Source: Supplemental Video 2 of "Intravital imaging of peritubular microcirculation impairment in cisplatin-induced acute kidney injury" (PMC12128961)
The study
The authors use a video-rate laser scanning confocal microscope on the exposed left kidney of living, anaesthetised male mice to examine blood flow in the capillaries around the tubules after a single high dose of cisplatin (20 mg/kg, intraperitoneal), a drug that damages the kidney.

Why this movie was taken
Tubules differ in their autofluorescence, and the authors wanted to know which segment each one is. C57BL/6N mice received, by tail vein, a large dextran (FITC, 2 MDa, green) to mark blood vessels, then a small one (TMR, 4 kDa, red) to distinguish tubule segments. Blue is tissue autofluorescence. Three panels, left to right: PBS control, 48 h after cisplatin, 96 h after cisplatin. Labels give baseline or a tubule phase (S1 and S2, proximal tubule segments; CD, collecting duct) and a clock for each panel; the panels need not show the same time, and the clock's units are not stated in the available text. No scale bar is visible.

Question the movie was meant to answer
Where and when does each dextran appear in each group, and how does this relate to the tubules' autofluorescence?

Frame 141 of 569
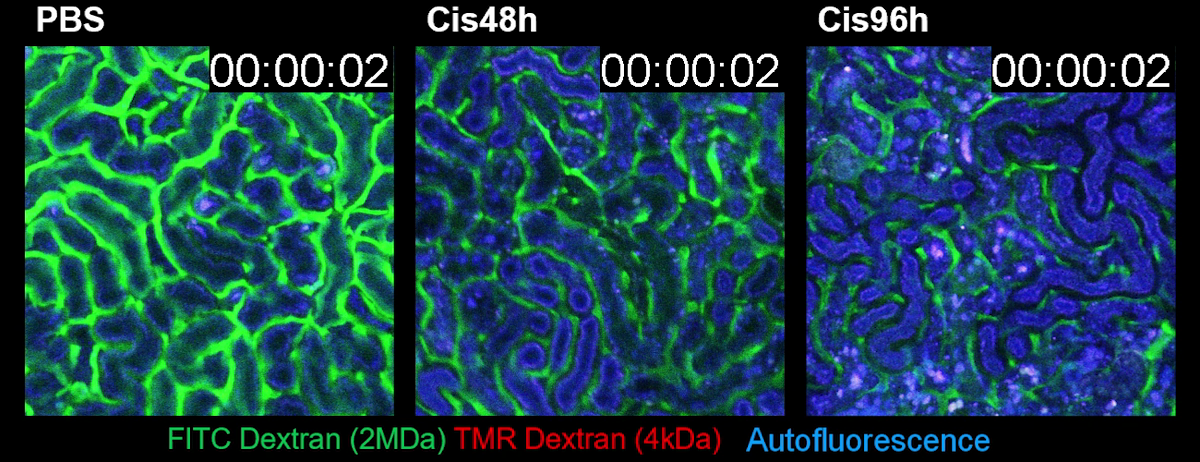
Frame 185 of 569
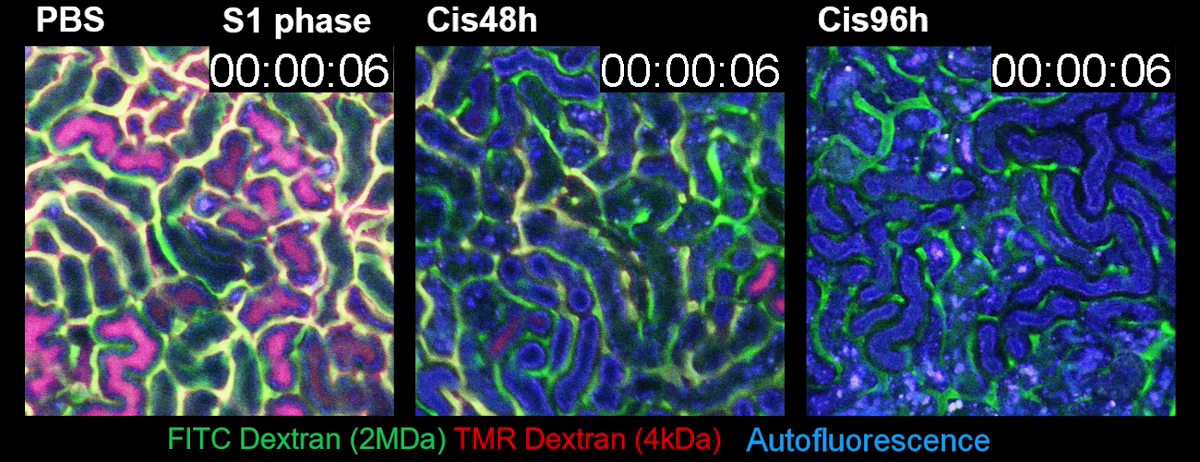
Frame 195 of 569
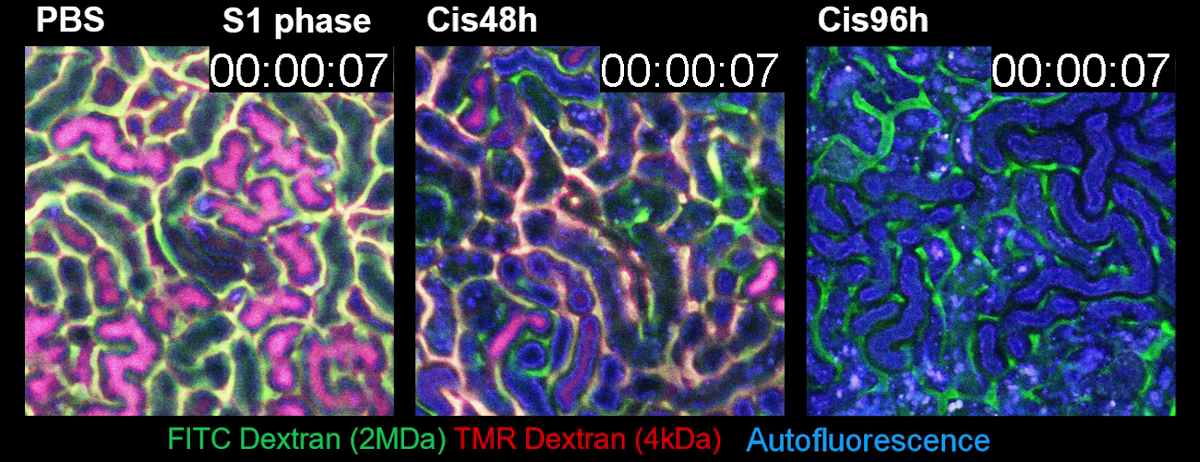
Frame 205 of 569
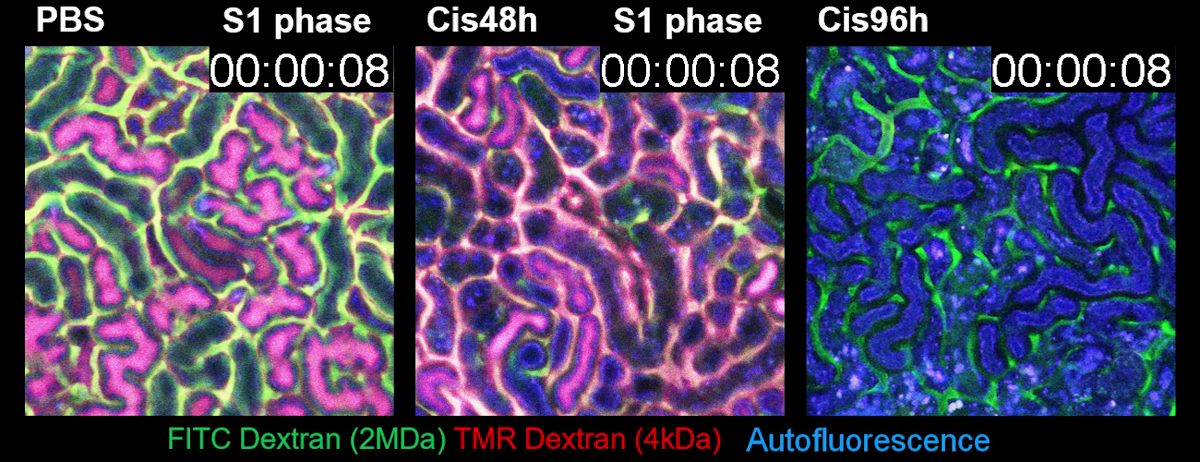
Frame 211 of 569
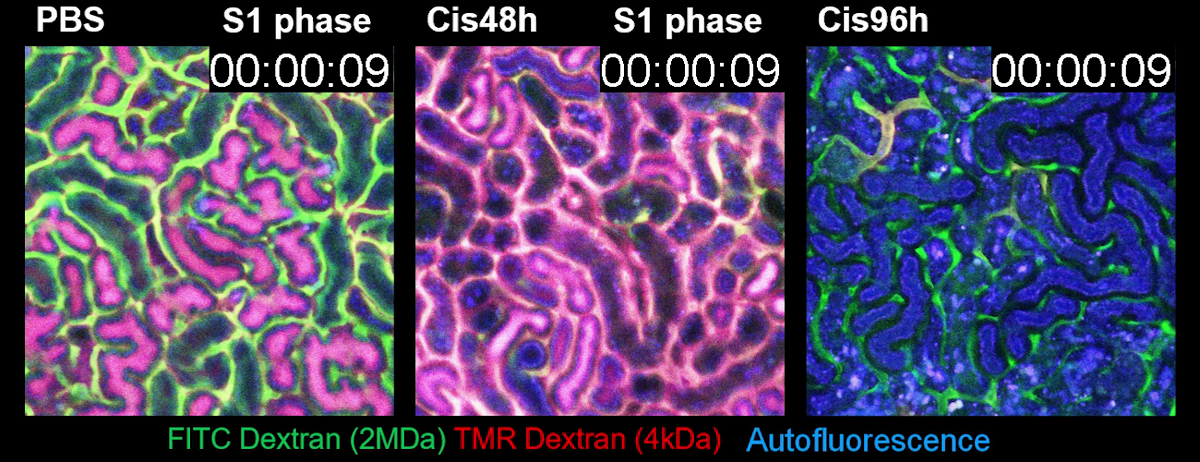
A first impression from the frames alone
Capillaries and the tubules they surround are delayed together, suggesting patchwork nephron-vascular territories. Seen: at 9 s in the 48 h kidney, the spiral smooth tubule is still empty while nearby S1 lumens are bright, and the capillary pieces against it still carry mainly 2 MDa dextran. Both gain TMR by 11 s. A similar late patch lies inside the coil above it. In PBS at 5 s, the vessels around the central curved tubule also lack TMR while other regions have it, and that tubule fills later than its neighbours. Established: efferent arterioles supply the peritubular capillaries, and superficial tubules can be surrounded by vessels from their own glomerulus. Inference: tubule arrival time may depend on which glomerulus is reached late, as well as on segment. That would confound segment assignment by filling order and could expose single-arteriole slowing after cisplatin.

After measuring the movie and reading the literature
No sign that late capillaries mark late tubules
In one control and one cisplatin-treated mouse kidney, a few tubules filled late beside late capillaries, but over 39 early-tubule regions the two arrival times showed no detectable link, although a weak or moderate link cannot be ruled out.

First, what could not be done: no nephron or vessel can be traced to its glomerulus in this single plane, each panel is one animal, and no other opened movie shows lumen filling. The cause of any delay is untested.

The reader saw tubules that fill late beside late capillaries and suggested that both wait on one glomerulus. The best example is real. At 48 h the spiral's inner vessel trails vessels outside the coil, and the spiral lumen is among the last S1 lumens, half-rising at 10.4 s. The stated moment is late: by 9 s that vessel is strongly red. The upper coil has a late patch, but its vessels are early overall. In PBS only the left border of the curved tubule is late. Vessels by its right arm and upper stretch are early, yet these fill no sooner. That the stretches are one tubule is my reading of the image.

The rule finds no support. Across 16 S1 regions at 48 h and 23 in PBS, lumen and bordering-vessel times show rho -0.05 and -0.02. Giving each vessel pixel to one lumen only, or removing position in the field, leaves values between -0.06 and -0.19, and neighbouring pairs keep the same order in 10 of 21 and 16 of 29 cases. The bootstrap intervals are wide (-0.65 to 0.51 and -0.44 to 0.41), and a planted coupling with 1 s scatter is often missed. Strong coupling is unlikely; moderate coupling is not excluded.

Some exceptions point to independence. The arm beside the spiral shares its late patch but half-rises at 6.7 s. Six of 6 PBS S2 regions fill at 10-13 s beside vessels filled by about 5 s, as segment order predicts. The lumen clearly precedes its capillaries in only one case, at 48 h; I withdraw a wider claim.

Ordinary physiology could produce this: lumen time from filtration and nephron length, capillary time from post-glomerular path. That is inference. Arrival is nearly flat along visible S1 stretches, so I could not show downstream travel as the cause of the spiral's delay.

Patchy capillary arrival appears in all three other movies opened, and the paper already reports it, worst around S1. It does not, in what I read, compare single lumens with adjacent capillaries. What remains new is that comparison, with a null result.

Filling order is not pure segment identity: S1-region lumens range from 5.5 to 10.4 s at 48 h. The movie does not show that adjacent capillary territories, or single-arteriole slowing by cisplatin, are the reason.

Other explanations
1. Shared late glomerulus supplying both tubule and capillaries (the reader's): about 15% as a general rule. For: the spiral and the left side of the curved tubule each have the latest vessels of their panel; PBS vessels of nearby regions are alike (0.27 vs 0.52 s). Against: correlations near zero, early arm in the spiral's late patch, early vessels on the other stretches of the apparent curved tubule. It may hold for single nephrons; tracing would be needed and cannot be done here.

2. The late capillaries in the 48 h S1 coil are the paper's S1-capillary defect at an early stage: about 35% for those vessels, and compatible with the best explanation. For: the paper finds perfusion failing around S1. Against: a late vessel also occurs in PBS, and most loop A and loop B vessels at 48 h are early.

3. Imaging artefact (drift, saturation, blur, repeated images): below 10% for the local delays. Drift ≤0.2 px, saturated red ≤2.4%. One-second sampling limits all onset comparisons.

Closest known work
Nearest: PMC12128961 (opened, the source). Same movie; reports patchy, S1-biased capillary delay. Left as new: only the region-by-region comparison of lumen and capillary arrival, which is a null result.
PMC8210690 (opened): single-nephron filtration rate from a filtered dye moving along mouse proximal tubule; same principle for lumen timing; no comparison with bordering capillaries in the parts read.
PMC9113743 (opened at passages): synchronised clusters of rat renal surface microvessels; vascular grouping, no lumen arrival, vessel types unresolved.
PMC9522658 (opened at passages): S1 and S2 told apart by autofluorescence in living mice; no arrival coupling in those passages.
Older micropuncture, dye and injection work on post-glomerular vessels is a lead from memory only; nine searches did not return it.

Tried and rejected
Automatic lumen segmentation (66 PBS, 71 48 h pieces): PBS rho -0.13, but it cut some 48 h tubules and took in interstitial slivers, so hand-placed centrelines were used. Late-fraction of vessel pixels: rank p 0.81 and 0.43. 85th-percentile vessel time: rho 0.14 and 0.09, p 0.30 and 0.33. A shifted-map null gave missing values where the rolled map left gaps, so its p values are not used. My first claim of lumen-first filling in both kidneys was dropped: no PBS case by onset, and for two of the four 48 h half-rise cases (top left) the fastest vessel pixels started first. Lumen times are not more alike for near regions at 48 h (2.34 vs 1.69 s) and only slightly in PBS (1.01 vs 1.21 s). Needed but impossible here: tracing nephrons and vessels to glomeruli (single plane), replicate animals.

